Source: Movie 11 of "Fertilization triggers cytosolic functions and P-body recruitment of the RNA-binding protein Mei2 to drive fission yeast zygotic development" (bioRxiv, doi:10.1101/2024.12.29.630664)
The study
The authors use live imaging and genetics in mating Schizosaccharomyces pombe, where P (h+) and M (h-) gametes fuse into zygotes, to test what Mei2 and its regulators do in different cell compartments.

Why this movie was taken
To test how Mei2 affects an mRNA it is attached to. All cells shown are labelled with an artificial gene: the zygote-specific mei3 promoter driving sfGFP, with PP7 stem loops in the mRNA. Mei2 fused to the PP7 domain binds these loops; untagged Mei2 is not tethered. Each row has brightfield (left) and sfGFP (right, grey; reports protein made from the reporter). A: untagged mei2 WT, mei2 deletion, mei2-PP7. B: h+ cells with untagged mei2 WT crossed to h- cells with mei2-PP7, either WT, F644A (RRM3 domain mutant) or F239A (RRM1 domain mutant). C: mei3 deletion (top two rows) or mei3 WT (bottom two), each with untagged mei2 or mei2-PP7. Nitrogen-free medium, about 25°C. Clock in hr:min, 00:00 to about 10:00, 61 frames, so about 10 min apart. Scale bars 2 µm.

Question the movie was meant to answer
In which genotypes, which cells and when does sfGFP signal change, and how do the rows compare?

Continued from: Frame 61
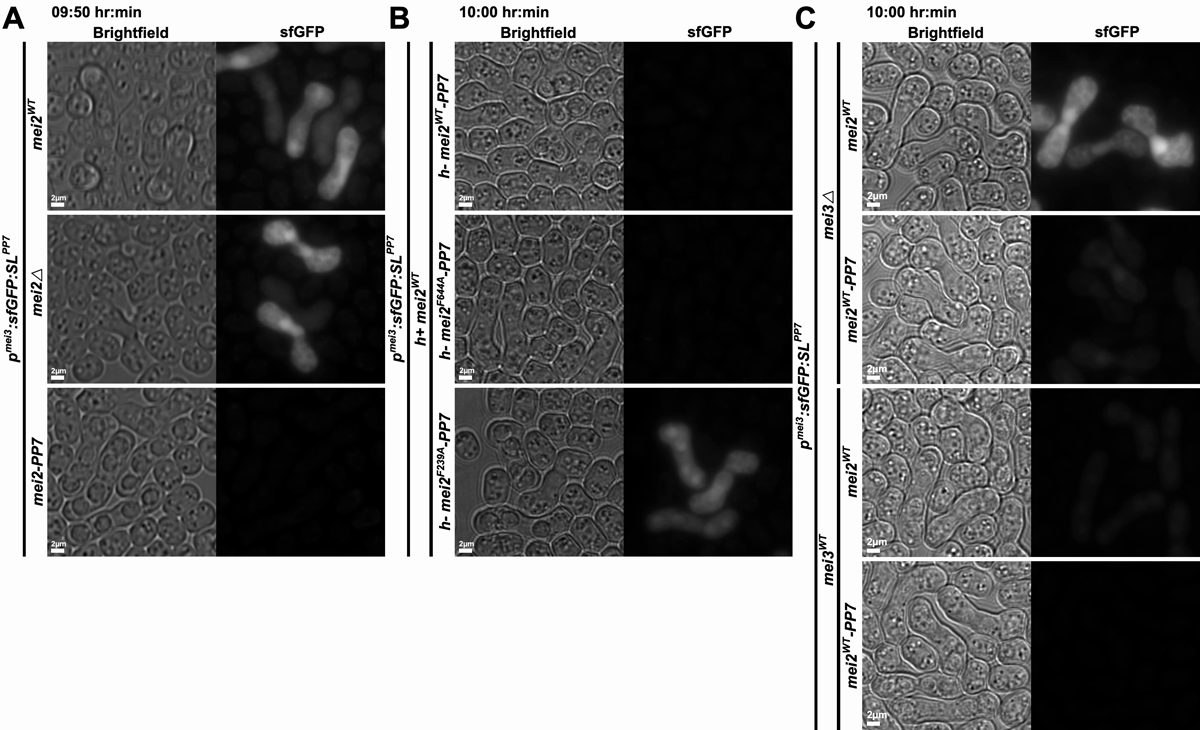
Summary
Starved P and M gametes fuse, and the Pi-Mi pair formed in the zygote switches on the mei3 promoter. Gametes stay at background throughout, so the reporter marks fusion; PP7 tethering then asks what Mei2 does to the bound mRNA. With untagged mei2 WT, a zygote goes from faint at 01:00 to strong at 01:10, and others follow asynchronously until about 07:30. Zygotes lacking Mei3 induce from about 01:00 and those lacking Mei2 from about 04:10, so neither protein is needed for induction. F239A zygotes are faint at 01:20 and strong by 02:20, with a third from 07:20. Tethered wild-type Mei2 leaves Mei3-positive zygotes dark to the end, although fused pairs are visible from about 01:00. Without Mei3, tethered zygotes show a trace from about 02:20 and climb slowly but stay faint. F644A zygotes, fused from 02:20, stay at or barely above background. Meiosis is visible too: patches of free sfGFP, probably nuclei, split into two (04:40 in mei2 WT, 05:30 in F239A) and then into four, and spores form from about 07:50, including in dark tethered zygotes. Meiosis-competent zygotes fade after an early peak, zygotes lacking Mei3 hold or gain signal, and those lacking Mei2 vary.

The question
The movie answers this largely. sfGFP rises only in zygotes, strongly with untagged Mei2, without Mei2, or with tethered F239A. Tethered wild-type Mei2 and F644A prevent clear signal in zygotes that demonstrably fused and in several cases sporulated, so repression appears to need RRM1 but not RRM3. In panel C, tethering lowers displayed output about six-fold without Mei3 and to background with it, so repression does not strictly require Mei3. Whether Mei3 makes it more complete is unproven, because untagged mei3 WT zygotes are already dimmer than mei3 deletion ones. Few zygotes per row and unknown mutant protein levels limit certainty. sfGFP cannot separate mRNA loss from blocked translation.

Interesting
First, in panel C untagged mei3 WT zygotes reach their peak within about half an hour and then lose roughly half their signal, whereas mei3 deletion zygotes rise more slowly but for hours, ending much brighter. Mei3, or the meiosis it triggers, may shut down its own promoter. I am fairly sure of the difference, not the cause. Test by measuring reporter mRNA, and by blocking meiosis downstream of Mei3.

Second, zygotes with tethered wild-type Mei2 sporulate while keeping the reporter silent, including in A, where the row lists no untagged Mei2. Mei2-PP7 may therefore repress its bound mRNA and still drive meiosis. Confidence is high for the spores, moderate for the inference. Test by scoring sporulation in mei2-PP7 strains with and without the loops.

Third, one lobe of a mei3 deletion zygote with untagged Mei2 becomes broad and square-ended from about 06:20. No third cell joins in brightfield, and the lobe enlarges gradually, so growth fits better than a second fusion. In other work, zygotes lacking Mei3 enlarge after fusion, and some refertilize (PMC7815208). Confidence is moderate. Test with differently labelled gametes and polarity markers.

